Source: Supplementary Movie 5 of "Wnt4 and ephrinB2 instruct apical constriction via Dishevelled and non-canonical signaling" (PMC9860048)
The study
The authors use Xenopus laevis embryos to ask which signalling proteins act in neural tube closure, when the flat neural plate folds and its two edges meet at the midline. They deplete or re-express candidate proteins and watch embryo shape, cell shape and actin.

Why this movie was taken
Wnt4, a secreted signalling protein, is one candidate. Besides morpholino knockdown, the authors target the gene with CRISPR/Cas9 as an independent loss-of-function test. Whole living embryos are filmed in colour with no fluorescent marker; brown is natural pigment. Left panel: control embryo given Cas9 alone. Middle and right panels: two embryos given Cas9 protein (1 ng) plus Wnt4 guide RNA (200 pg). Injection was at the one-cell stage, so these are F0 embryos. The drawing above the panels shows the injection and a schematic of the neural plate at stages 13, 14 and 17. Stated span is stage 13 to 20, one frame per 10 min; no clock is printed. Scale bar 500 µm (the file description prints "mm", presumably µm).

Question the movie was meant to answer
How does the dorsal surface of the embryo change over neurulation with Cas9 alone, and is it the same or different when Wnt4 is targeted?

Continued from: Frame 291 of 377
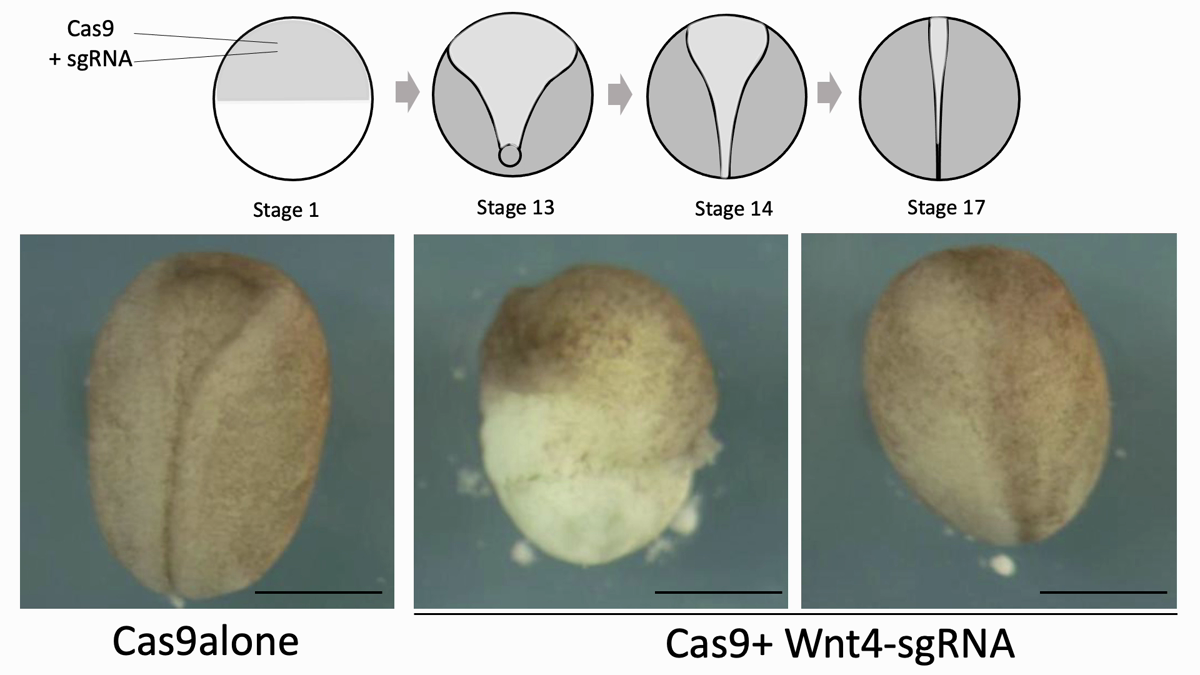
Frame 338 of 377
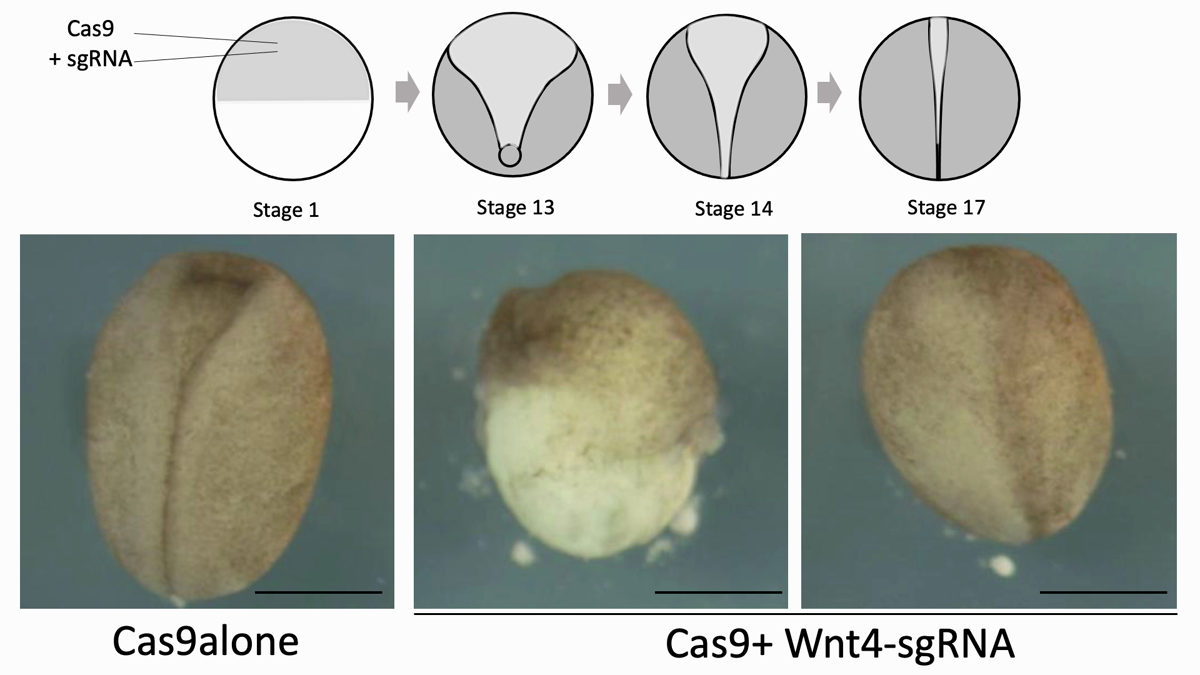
The Cas9-alone embryo is now drawing its anterior neural plate closed. The prominent fold advances steadily toward the midline, and the opposite anterior edge, indistinct until now, shows as a border facing it. Between them the dark crescent becomes a narrower, sharper-cornered hollow, from about 420 to 340 µm across. Apical constriction within the plate and at its hinges would produce this. The flanking ectoderm is probably pulled along: in other Xenopus embryos it is stretched passively by the plate and resists closure [PMC9340557]. The posterior groove stays a thin line, and the anterior plate is still open, so this is fold convergence, not visible fusion.

The less affected Wnt4-targeted embryo does not follow. Its band gains a slightly crisper edge posteriorly, perhaps a shallow groove or a small roll, but no paired folds rise and the body stops lengthening.

In the severe embryo, the lip remains stalled while a hazy fringe appears along the flank beside the exposed yolk, and the embryo shrinks slightly further. Tissue is probably loosening or leaking there, which supports declining integrity over active contraction.

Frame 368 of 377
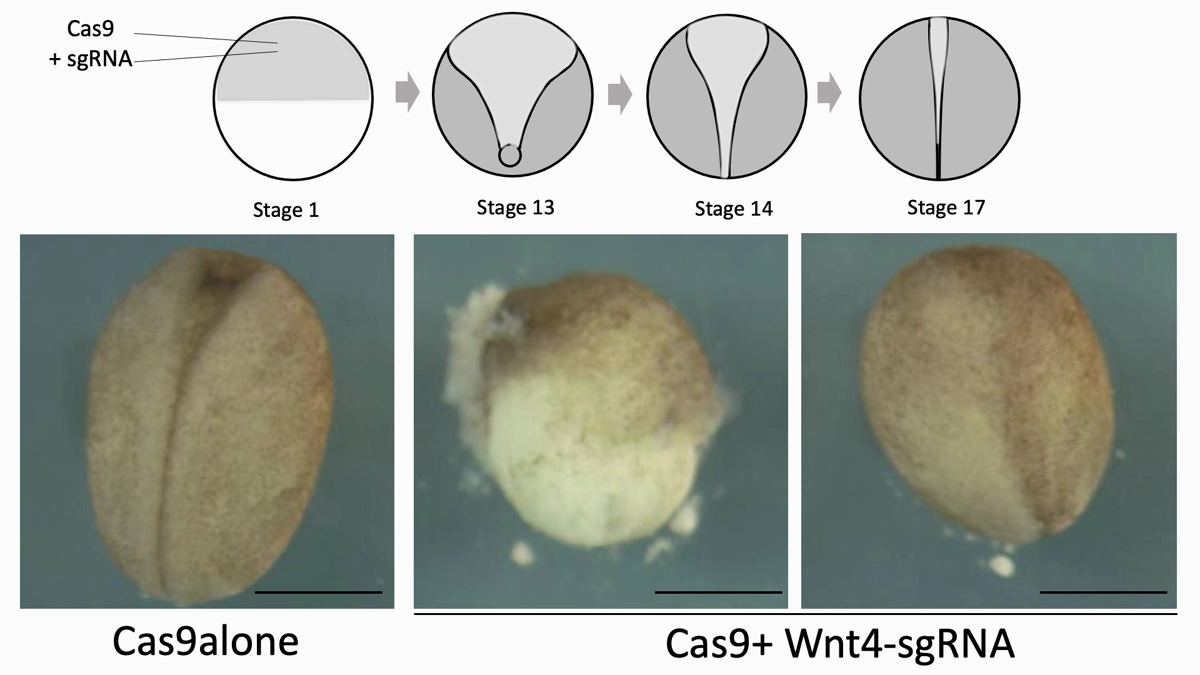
The severe Wnt4-targeted embryo is breaking open. A pale speck appears on its pigmented shoulder, swells quickly into a clump and then spreads along the flank as a ragged mass, after which the outflow slows. A hazy fringe also grows along the opposite flank near the rim, so the surface is failing in more than one place. The ectoderm probably tore where it had been notched and crowded, releasing yolky cells or their contents. This strengthens the leakage reading over active contraction, and because the embryo is probably dying, its missing folds say little about Wnt4 in neurulation.

The Cas9-alone embryo keeps closing: both anterior folds draw nearer, and the dark hollow between them narrows steadily from about 340 to 240 µm, becoming a small wedge at the head end. Fusion is still not visible.

In the less affected targeted embryo, the band now has a sharper, darker posterior edge beside a low ridge, which makes a late, shallow groove more likely than uneven pigment. Some bending may therefore be starting, so delayed or weak neurulation fits better than complete absence, although no clear pair of folds has formed.

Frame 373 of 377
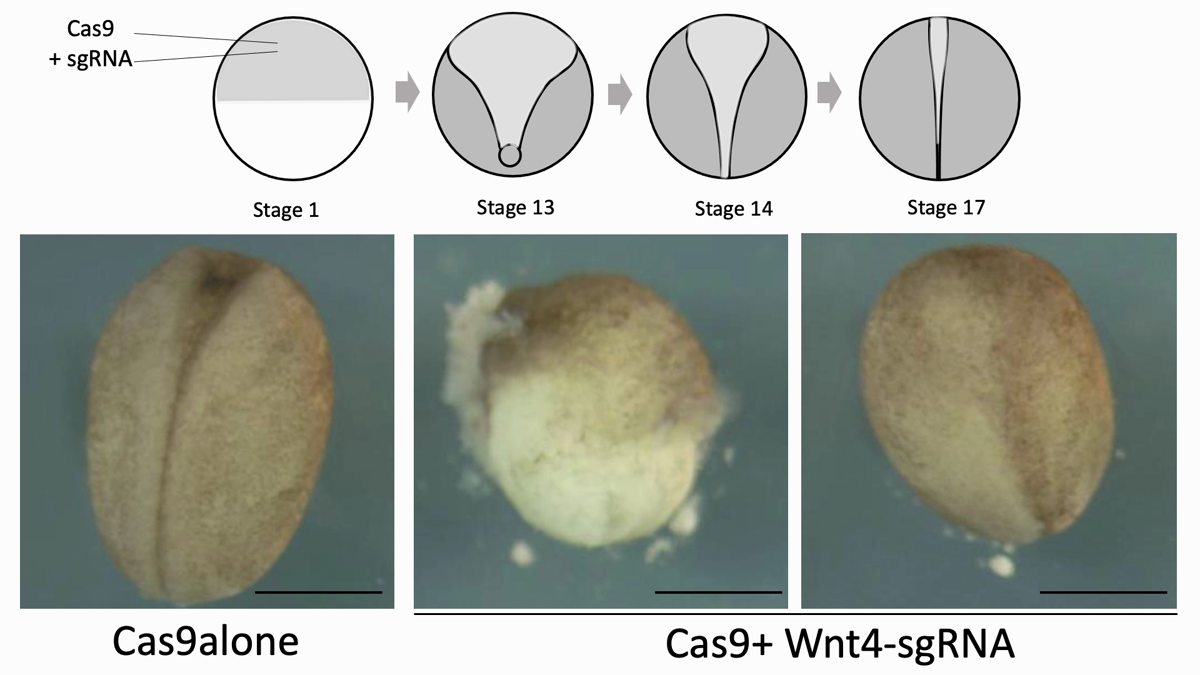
The torn Wnt4-targeted embryo has nearly stopped releasing material. The ragged mass over its pigmented shoulder keeps its extent, the exposed yolk holds its outline, and only a small new speck has come free beside the opposite flank, probably a few shed cells. The burst was therefore brief, perhaps because the internal pressure driving it was spent or the clump plugged the tear. Neither would mean healing, as the wound edges do not visibly draw together.

The Cas9-alone embryo is still closing at the head end. The open wedge between its anterior folds narrows from about 240 to 220 µm, the same pace as before, and no fusion is visible. The less affected targeted embryo keeps its single dark-edged groove and low ridge. Its stillness does not show arrest, because only one recorded image, nominally 10 min, separates the two views: the file holds each recorded image for four or five frames, so its 377 frames contain 87 images, nominally about 14 h.

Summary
Neurulation couples convergent extension, which narrows and lengthens the dorsal tissues, with apical constriction, which bends the plate so that its folds can meet. I give times as frames. The file holds each recorded image for four or five frames, so there are 87 images, nominally about 14 h at 10 min each; the stated interval is the only clock.

The Cas9-alone embryo starts with a nearly closed blastopore and a flat, open plate. It lengthens and narrows until about frame 143, then lengthens at constant width. It shows an emerging fold by 239 and a clear ridge by 291. It then draws its anterior folds together, from about 420 µm apart at 291 to 220 µm at 373. Fusion is never visible.

Both Wnt4-targeted embryos begin with exposed yolk. The less affected one closes its blastopore by about 143 and then elongates until about 291, but later forms only a single dark groove beside a low ridge. The severe one slowly advances its lip, bulges as the lip stalls between about 191 and 260, abruptly deflates by 265, keeps shrinking, and bursts at about 342–351.

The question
The movie answers this partly. With Cas9 alone, the dorsal surface elongates, raises folds and brings them close together (frames 143, 260, 291, 373). The body becomes about 19% longer and 7% narrower. With Wnt4 targeted, it behaves differently: neither embryo raises a clear pair of folds by frame 373. Elongation is not lost in the less affected embryo. Excluding the plug, it becomes about 8% longer and 7% narrower, mostly after its blastopore closes.

The cause is less clear. Both targeted embryos already had incomplete blastopore closure at frame 1, and the severe one was breaking open by the end, so its missing folds say little. The less affected embryo is better evidence, but late gastrulation followed by late extension fits delay as well as a bending defect. In the study's morpholino movie, where one dorsal blastomere received the Wnt4 morpholino, the embryo shown starts with a closed blastopore and still forms a groove. With one control, two F0 embryos, and no rescue, control guide or genotype shown, a Wnt4-specific role in neural closure is supported rather than proven.

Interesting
1. Blastopore closure is late in one targeted embryo and fails in the other (frames 1, 143). Wnt4 might also act in gastrulation, or injection may have been toxic. The defect is clear; the cause is uncertain. Film from stage 10, add a control guide and mRNA rescue, sequence each embryo, and target only neural blastomeres.

2. The less affected embryo elongates late, at about the control's pace between frames 143 and 291, and then makes a groove without paired folds (frame 373). Convergent extension may be delayed but working while apical constriction or fold elevation lags, or the whole embryo may simply be slow. Confidence is low to moderate, because a roll could change both outline and band. Film longer, stain actin and Sox2, and measure apical areas and cell elongation.

3. The severe embryo's cap bulges, then loses about 9% of its projected area in one image (frames 260 to 265) and about 19% by 291, well before its visible rupture. The exposed yolk does not shrink in that time, so a cavity under the ectoderm may have swollen and leaked. In normal embryos a punctured archenteron empties and collapses [PMC10182286]. Shrinkage is fairly certain, leakage moderately so; contraction remains possible. Fill the cavities with fluorescent dextran, add a dye for dead cells, and image actomyosin.

